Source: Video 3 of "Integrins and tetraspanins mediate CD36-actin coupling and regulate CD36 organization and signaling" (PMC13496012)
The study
The authors image CD36 in living human microvascular endothelial cells (TIME cells stably expressing low levels of mNeonGreen-actin) by TIRF microscopy, and ask how CD36 is organised and moves at the plasma membrane and how this relates to the actin just beneath it. They compare wild-type CD36 with a point mutant, G12V, in its N-terminal transmembrane domain.

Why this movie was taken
It illustrates the single-molecule tracking step. Left panel: CD36-WT; right panel: CD36-G12V, in different cells. White spots are HaloTag-CD36 sparsely labelled with the dye JF549. Coloured lines are computed particle tracks; the colours are random and only help to tell neighbouring tracks apart. The actin channel is not shown. Each panel is a zoomed-in area of 8.1 × 8.1 µm, cropped from a larger view. Frames were acquired at 10 Hz; 49 frames, printed clock 0.1 to 4.9 s. No scale bar.

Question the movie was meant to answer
How do individual CD36 molecules move in the plasma membrane over a few seconds, for the wild-type and the mutant protein?

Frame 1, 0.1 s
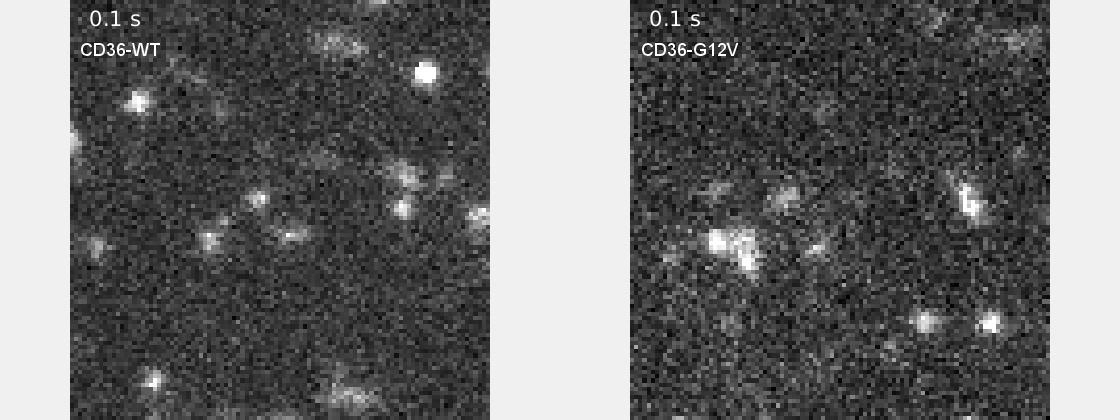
CD36 is a scavenger receptor that endothelial cells use to bind thrombospondin-1, oxidised lipoproteins and fatty acids. Two transmembrane helices anchor its large extracellular domain, leaving only short cytoplasmic tails. In other work, CD36 forms nanoclusters that aid signalling through Src-family kinases such as Fyn, and in macrophages the cytoskeleton confines its diffusion. Cortical actin could therefore restrain a receptor with almost no cytoplasmic portion, either as a fence or through partners. G12V replaces a small glycine in the N-terminal helix with bulkier valine, which could disturb helix packing and contacts with other CD36 molecules or membrane partners. Tracking tests whether that alters motion.

At this moment, sparse labelled CD36 lies scattered in the ventral membrane of both cells; most copies are unlabelled, so isolated spots may still belong to clusters. Some receptors give compact, bright spots, as expected if they barely move during one exposure, including two in the G12V cell. Others are smeared, suggesting fast diffusion within the exposure; the elongated G12V signal in the close-up could instead be two neighbouring molecules. Both proteins thus probably include slow and mobile receptors already, but one frame, with no tracks yet drawn, cannot establish mobility or a mutant difference.

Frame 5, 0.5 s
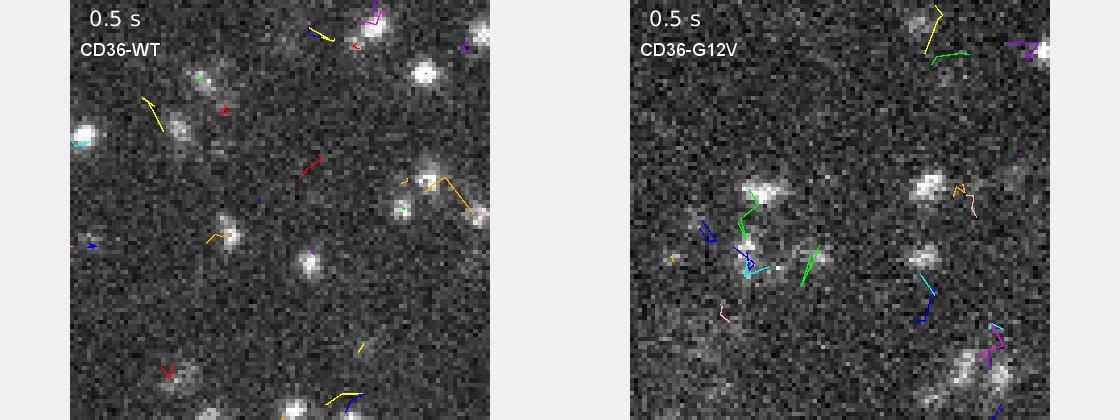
CD36 shows a wide range of mobility within 0.4 s, consistent with some copies diffusing freely in the bilayer while others are held. In the wild-type cell, two receptors, one bright and one dimmer, keep essentially the same position throughout. Another stays nearly still until 0.3 s, then shifts about half a micrometre, as if released from a transient restraint, although diffusion alone can produce such a jump. A mobile receptor overlaps the dimmer stationary one at 0.3 s and is resolved from it again by 0.5 s, so this was probably a passing encounter rather than stable binding.

The two compact G12V spots that I took as nearly immobile are in fact mobile: one travels more than 1 µm, through uneven steps, its path broken into track fragments. Weaker anchoring of the mutant is possible, but these few molecules, in different cells, cannot establish it, nor can motion alone identify actin as the wild-type restraint.

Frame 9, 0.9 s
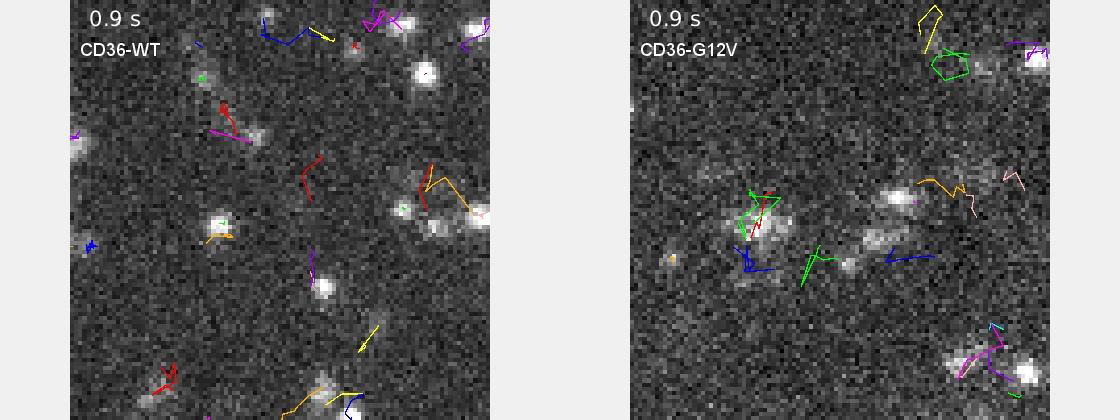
Both CD36 proteins still show restrained and mobile copies, so the states seem to be shared rather than exclusive to either. In the wild-type cell, the bright and dimmer stationary receptors hold their positions through 0.9 s, which suggests tethering, probably to the cortex or a matrix-bound partner. A mobile receptor passes close beside the dimmer one again and separates, supporting chance encounter over binding. Another wild-type copy covers roughly 1.5 µm, as expected for lipid-bilayer diffusion with little restraint.

In the G12V cell, a dim receptor also stays in place, so the mutation does not abolish immobility. Nearby, one copy is compact at 0.7 s, then smeared, perhaps speeding up within the exposure. Two or more mutant receptors seem to converge into one bright signal at 0.8 s that broadens by 0.9 s, so overlap need not mean dimerisation. The linker breaks one receptor's path at a step of about 0.4 µm, so short tracks may under-report fast motion.

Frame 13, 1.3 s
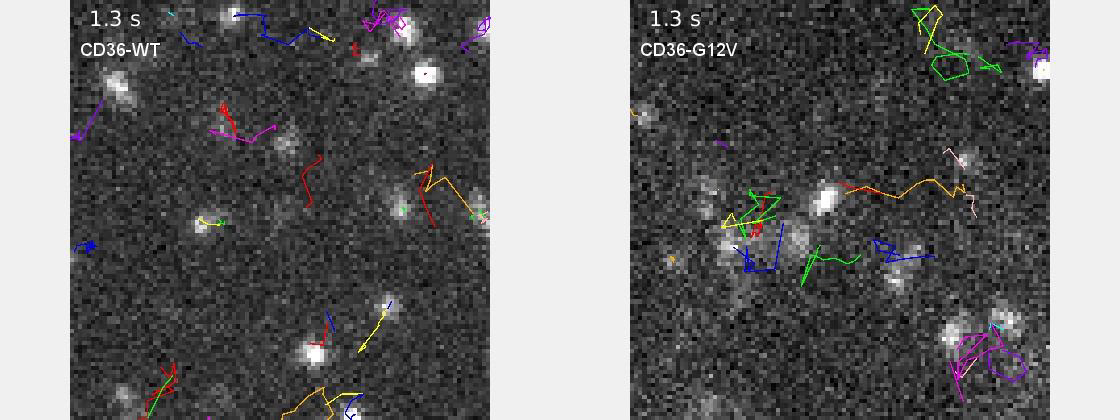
Membrane CD36 continues to switch between moving and pausing in both cells. In the wild-type cell, the two stationary receptors stay tethered, now for over a second, while another copy crosses about 1.4 µm of membrane in successive steps. A third receptor drifts a short way, then holds position from 1.1 s as its signal drops; a transient restraint plus bleaching of one of two dyes would fit, but so would a partner leaving.

A bright G12V receptor also travels about 1.4 µm, mostly in one direction, although its track breaks midway. Diffusion can give such a run, as can a barrier-lined path; in other work the cytoskeleton restricts CD36 movement in the membrane (PMC8044760). Another mutant copy roams back and forth within less than 1 µm, possibly corralled, so G12V does not produce uniformly unrestricted motion. Two others come within half a micrometre, then their signals move apart and dim, again suggesting encounter rather than stable association.

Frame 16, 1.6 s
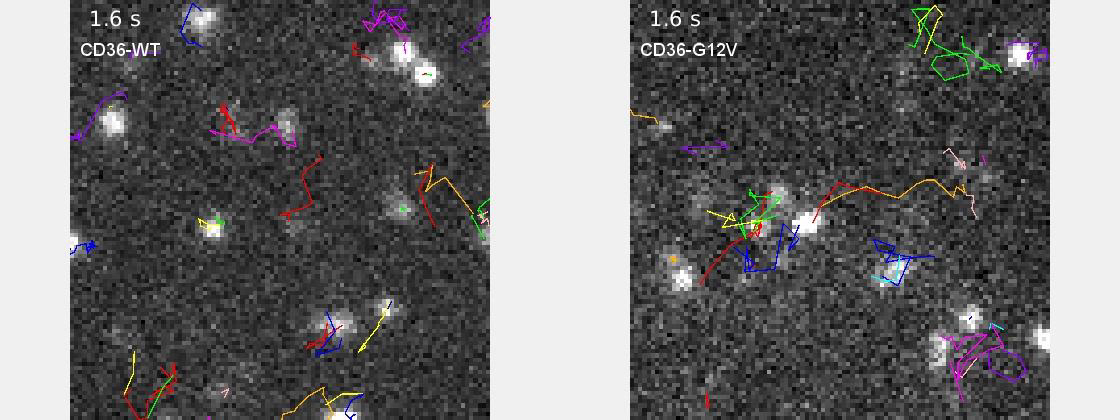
CD36-G12V probably alternates between temporary confinement and faster diffusion. One mutant receptor's track, tightly knotted at first, now runs about 1 µm away from the knot in 0.3 s, mostly in one direction. It may have escaped a corral or a binding partner, and free diffusion in the bilayer could cover that distance. However, a receptor signal is still present at the knot at 1.6 s, so the linker may have joined a trapped copy to a passing one. A second receptor captured at the same site would also fit.

The bright G12V receptor that made the long run now pauses, steps about half a micrometre between 1.4 and 1.5 s, then pauses again. Hopping between membrane compartments predicts such motion, but so few steps cannot separate it from chance.

In the wild-type cell, both stationary receptors remain tethered. A mobile copy closes to roughly half a micrometre from the brighter one without displacing it, while another, compact at first, becomes smeared by 1.6 s, consistent with faster motion.

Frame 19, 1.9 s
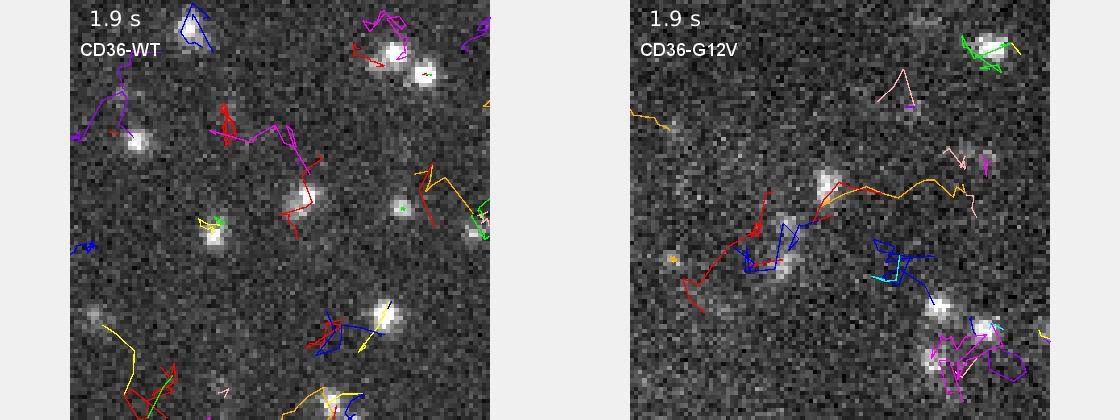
A CD36-G12V receptor that had roamed within less than 1 µm now breaks out of that area. It moves roughly 1 µm in 0.2 s, then nearly stops between 1.8 and 1.9 s. This roam, jump and pause fits escape from a cortical compartment or transient partner, and its nearly isolated signal makes a tracking mix-up less likely than at the earlier knot. That knot has lost its distinct signal, so any trapped copy there may have left or bleached.

The bright G12V receptor reverses, moving about 0.8 µm back toward its earlier path. The turn weakens the idea of steady guided transport, although diffusion in a barrier-lined channel could still run both ways.

In the wild-type cell, one copy covers about 1.5 µm, smearing at 1.8 s, though a dim receptor near its destination leaves identity uncertain. Another again approaches the brighter stationary receptor and retreats; both stationary receptors hold, so their restraint outlasts these encounters.

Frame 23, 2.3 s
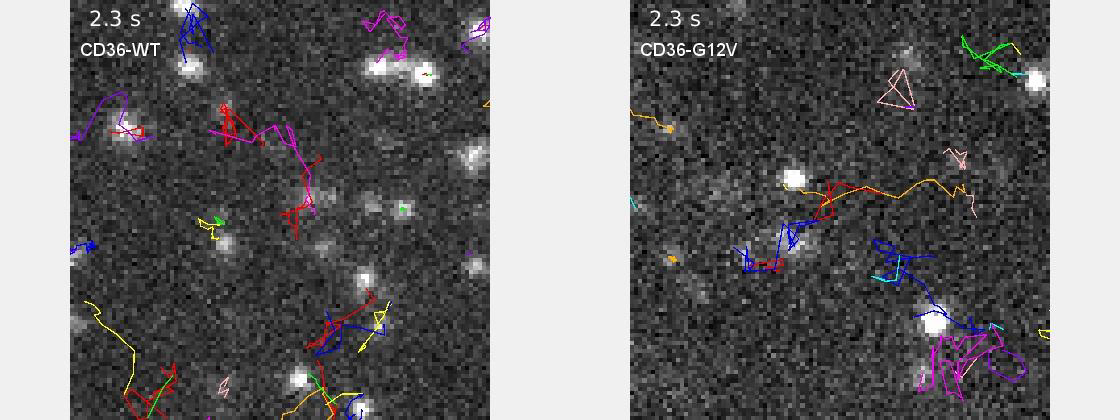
Mutant CD36 molecules repeatedly meet and part, which probably reflects two receptors sharing a corral or associating briefly. In the G12V cell, two receptors merge into one bright signal by 2.1 s, separate by about 0.7 µm at 2.2 s, then form a single bright, compact signal at 2.3 s. Chance re-encounter between neighbours remains possible. The long-running G12V receptor steps about half a micrometre by 2.1 s and then almost stops, again suggesting hop-and-pause motion, while another mutant copy moves roughly 1 µm.

In the wild-type cell, two bright signals break up. One gives several dim signals by 2.3 s; the other leaves a faint signal behind as a brighter one moves off. The receptors probably overlapped for a few tenths of a second and then diffused apart, although smearing and bleaching could add to the dimming. A fragmenting track there suggests that such overlaps can hide identity. Both stationary wild-type receptors hold, even with mobile copies beside them.

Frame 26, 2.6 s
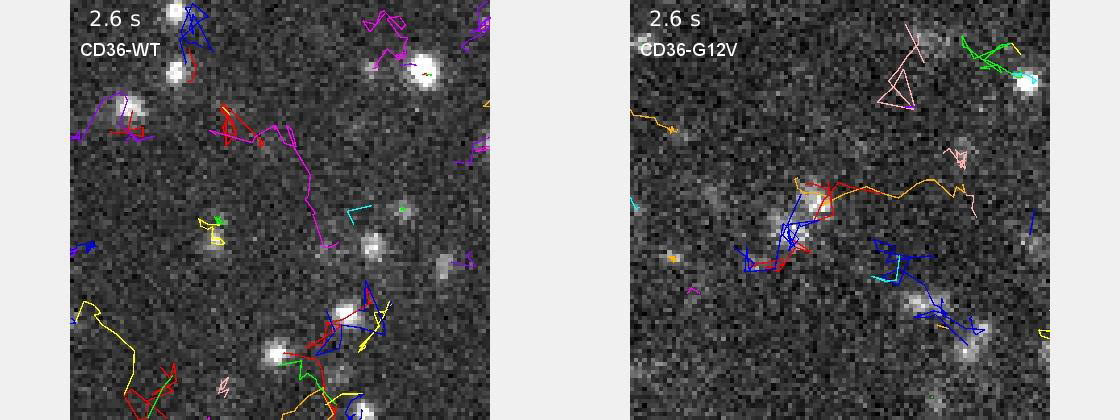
Wild-type CD36 now shows its first prolonged meeting with a restrained copy. A mobile receptor reaches the brighter stationary one at 2.4 s, and by 2.5 s they form a single, more intense signal that persists to 2.6 s. Earlier visitors retreated, so this one may have been captured at the same tether or entered a cluster, but 0.2 s cannot exclude chance overlap. The dimmer stationary receptor also holds.

Near it, the dim wild-type signals give way to a brighter, broad one at 2.4 s that is compact by 2.6 s. This recovery argues that smearing and separation, rather than bleaching, caused much of the earlier dimming. Below, two more wild-type copies probably converge and then move as one signal.

In the G12V cell, the bright, merged signal of 2.3 s gives way to two dimmer ones over 1 µm apart, favouring brief association, although a nearby third receptor confuses identity. The long-running receptor leaves its pause, moving about 0.6 µm toward a neighbour, while the dim stationary copy remains held.

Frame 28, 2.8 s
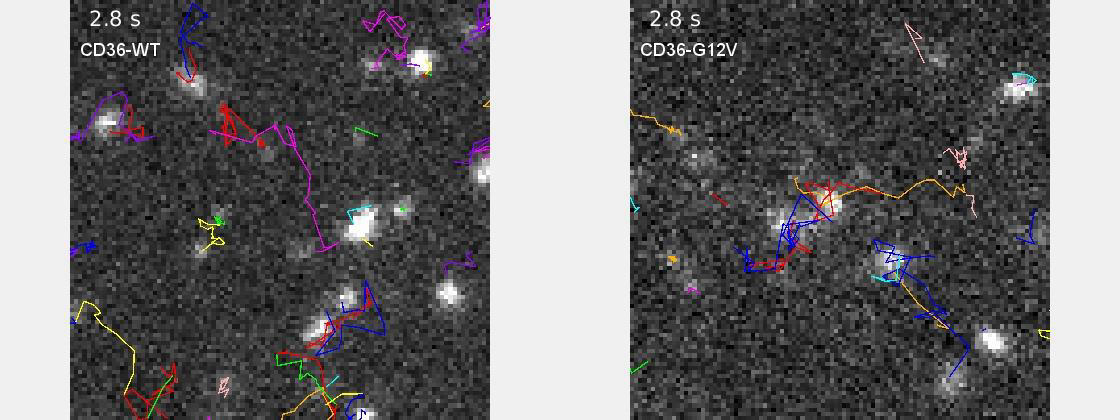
CD36 copies of both proteins keep meeting and parting, and the longest-held wild-type site now changes. The shared signal still covers the site at 2.7 s. By 2.8 s the site, where a receptor had been fixed to within about 0.05 µm until 2.3 s, is nearly dark, and one copy's worth of light lies about 0.3 µm away. The tethered copy may have bleached, leaving its visitor, or it may have been released as the visitor bleached; no second bright copy is seen leaving. The dimmer receptor holds.

Less than 1 µm from the dimmer one, two wild-type copies probably converge into a bright, elongated signal without displacing it. Another copy is smeared until 2.7 s and compact at 2.8 s, as expected if it slowed or became briefly restrained.

In the G12V cell, two receptors stay within about 1 µm of each other while changing position, consistent with a shared corral, though not a rigid pair. Lower down, one copy moves about 0.7 µm, then slows. Two neighbours remain separate, but the linker may have swapped their identities. A bright copy elsewhere barely shifts, so mutant CD36 still pauses.

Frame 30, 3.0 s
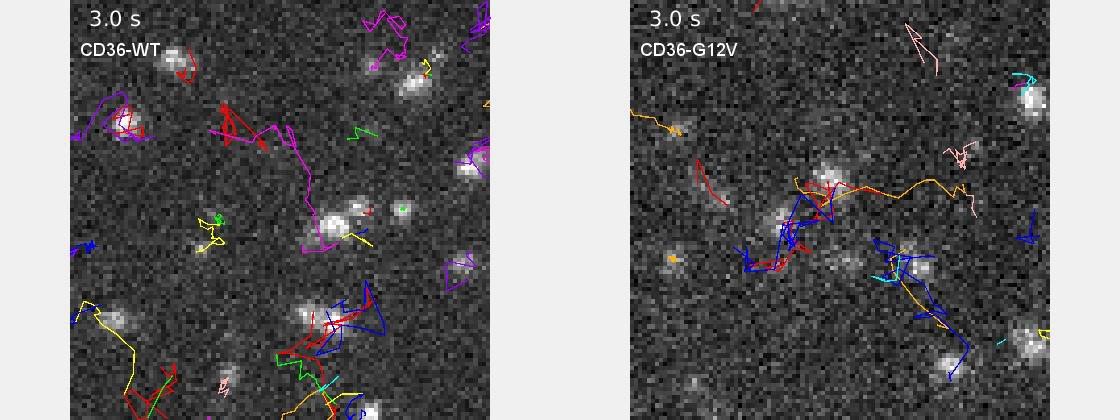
The wild-type CD36 left beside the longest-held site is no longer pinned. At 2.9 s it still sits about 0.25 µm from that site, and by 3.0 s it has crossed to a similar distance on the other side. Diffusion in a small corral or a loosened tether would give this, but so would a mobile visitor that stayed after the tethered copy bleached. A weak signal near the site at 3.0 s is probably a dim neighbour passing by, since a dim copy lay about 1 µm away just before. The dimmer stationary receptor holds.

Beside it, the merged wild-type signal separates within 0.1 s into two signals, about 0.6 µm apart by 3.0 s, again favouring brief overlap over stable association. The copy that had just become compact smears and moves about 0.6 µm, so its pause was very short.

A compact G12V receptor likewise smears, then moves roughly 0.7 µm in all. The central mutant pair spreads slightly beyond 1 µm, weakening the shared-corral idea, while the dim stationary copy persists. Both proteins therefore still switch between states.

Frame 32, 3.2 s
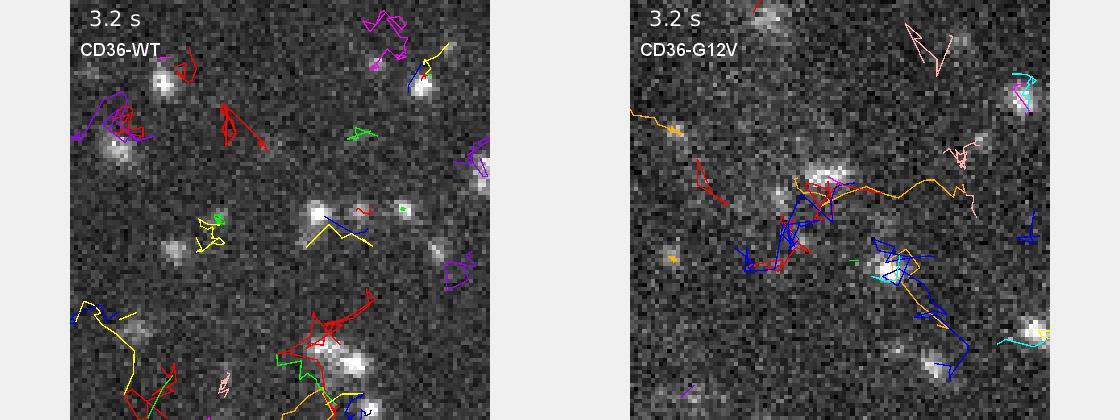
The wild-type CD36 at the once-held site now roams around it. It lies about 0.5 µm away at 3.1 s and about 0.2 µm away at 3.2 s. A leaky corral would turn it back like this, though two steps could do so by chance. The weak copy on the far side has only about a quarter of its brightness and moves off, so it is probably a passing neighbour and not the visitor that arrived at 2.4 s. Whether the roaming copy is the former tethered receptor or that visitor stays open.

Beside the dimmer receptor, which still holds, the separating wild-type copies spread to about 0.8 µm. Another wild-type pair shifts 0.8–0.9 µm in the same direction while staying about 0.6 µm apart. A shared barrier-lined path might explain this, but so might coincidence over two steps.

In the G12V cell, receptors probably converge into one intense, compact signal by 3.2 s. Another mutant signal stretches to about 1 µm, from fast motion or two neighbours, while the dim stationary copy holds.

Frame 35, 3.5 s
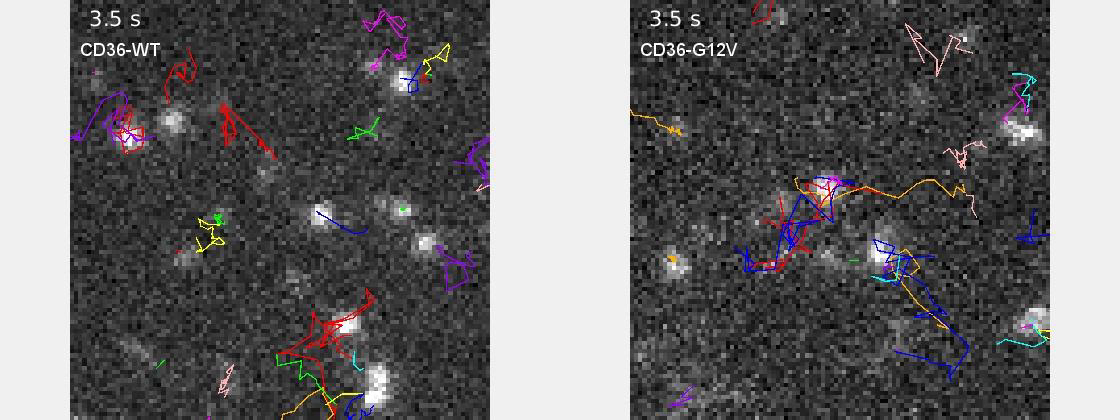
CD36-G12V can swap between compact and spread-out states in neighbouring membrane patches. The elongated mutant signal condenses by 3.3 s and hardly moves through 3.5 s, as expected if a fast copy slowed or two neighbours entered a small corral. Nearby, the intense signal broadens from 3.4 s and shifts about 0.4 µm, suggesting loosened confinement or receptors starting to part. Another mutant copy smears and dims as it moves roughly 0.7 µm. The dim stationary mutant holds and brightens by 3.5 s, probably because a mobile neighbour joined it.

In the wild-type cell, the pair that had moved together now separates to about 1.3 µm, so coincidence fits better than the shared path I raised. One member closes on a third, bright receptor that has itself moved little. The roaming copy returns to within about 0.15 µm of its old site at 3.3 s, then lies about 0.5 µm away at 3.4 and 3.5 s. It stays near without settling, as loose confinement predicts, though chance could do it. The dimmer stationary receptor holds although a mobile copy comes within half a micrometre, so its restraint remains selective.

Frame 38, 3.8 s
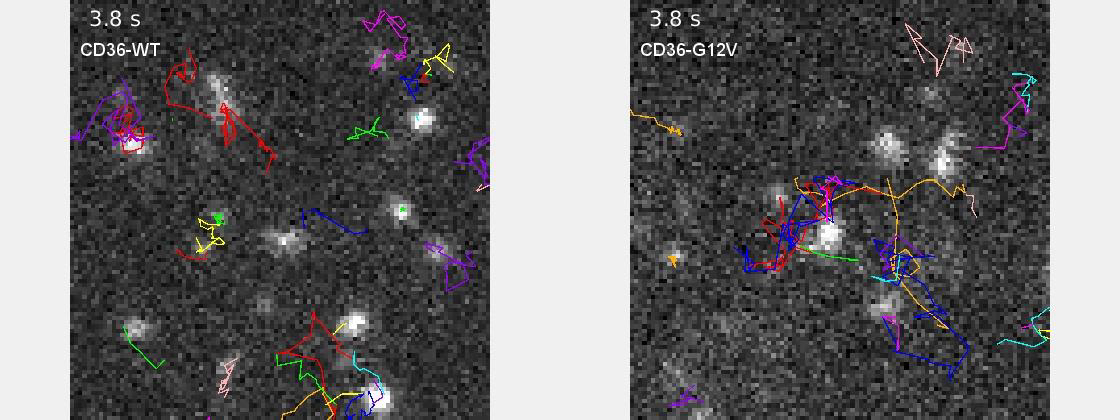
CD36-G12V now shows its clearest escape from a confined patch. The intense mutant signal that had begun to broaden smears out at 3.6 s, is compact again well over 1 µm away at 3.7 s, then shifts only about 0.4 µm more, covering about 2 µm in all. The earlier broadening therefore probably was loosening, followed by free diffusion and slowing elsewhere, although a nearby copy could have been mistaken for it. A second mutant receptor moves about 1.5 µm toward it, but the two stay over 1 µm apart. The signal that had condensed shifts nearly 0.9 µm and stays bright, and the dim stationary copy loses its added brightness, as expected if a visitor left.

In the wild-type cell, a mobile receptor joins the third, slow one by 3.6 s, and a single signal nearly twice as bright persists to 3.8 s. Shared restraint or clustering would give this, but so would a lingering chance overlap. The dimmer stationary receptor also persists. The roaming copy is now about 0.9 µm from its old site, so it has moved beyond its earlier range. Another receptor moves about 1 µm from a bright neighbour that barely shifts.

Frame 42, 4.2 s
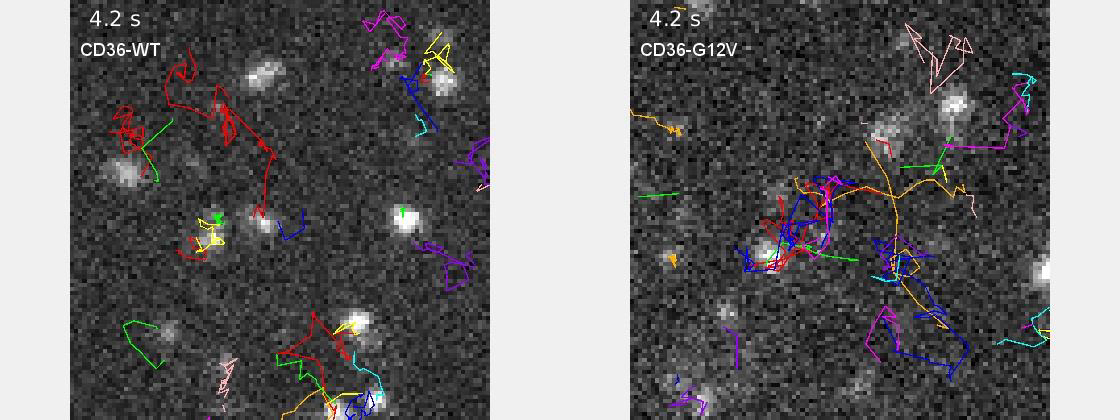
Mobile wild-type CD36 is visiting restrained copies and leaving again. The visitor that joined the slow receptor at 3.6 s stays through 4.0 s, then lies over half a micrometre away at 4.1 s while the resident holds. That stay of about half a second fits brief capture or a shared corral better than most crossings, but it is reversible. Another mobile receptor now closes on the dimmer stationary one, from about 1 µm at 3.8 s to 0.3 µm at 4.1 s, and by 4.2 s the two form one brighter, compact signal. Another wild-type copy condenses from a smear and stays within about 0.3 µm from 4.0 s, so it has slowed.

In the G12V cell, the bright signal that had condensed earlier spreads at 4.0 s into parts about half a micrometre apart, dims, and a compact signal appears about 1.2 µm from its start by 4.2 s. Several mutant receptors may have shared that signal and parted, although smearing could contribute. The two mutant receptors that had approached each other never meet; one turns and runs over 1 µm away. The dim stationary mutant holds, and another very bright signal enters at the crop's edge from 4.1 s.

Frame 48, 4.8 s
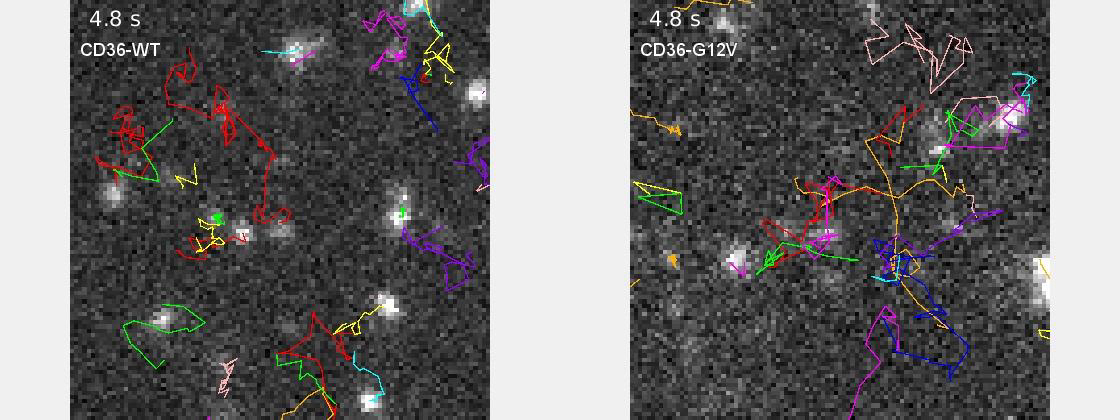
The wild-type meeting at the dimmer stationary CD36 proves brief. The second copy lies about 0.6 µm away at 4.4 s, and the two signals overlap again at 4.6 s. The resident holds through 4.8 s, but about 0.2 µm from where it sat before the visit. A small shift of a flexible tether or of its corral would fit, so restraint here outlasts contact with other copies. The third, slow wild-type receptor stays within about 0.3 µm for the whole interval, whereas another smears at 4.5 s and is compact over half a micrometre away at 4.6 s, probably after a short release.

CD36-G12V shows a reverse sequence: one spread-out copy condenses by 4.3 s, barely moves between 4.4 and 4.5 s, then smears by 4.7 s, consistent with a transient restraint. A dim mutant copy runs about 1 µm outward and back, which argues against steady directed transport. Two copies near the bright signal that broke up remain over 1 µm apart, supporting its separation. The dim stationary mutant still holds. The signal at the crop's edge brightens and spreads to over 1 µm, as a cluster, a membrane-near vesicle or several crowded copies would. Both proteins still alternate between restraint and diffusion.

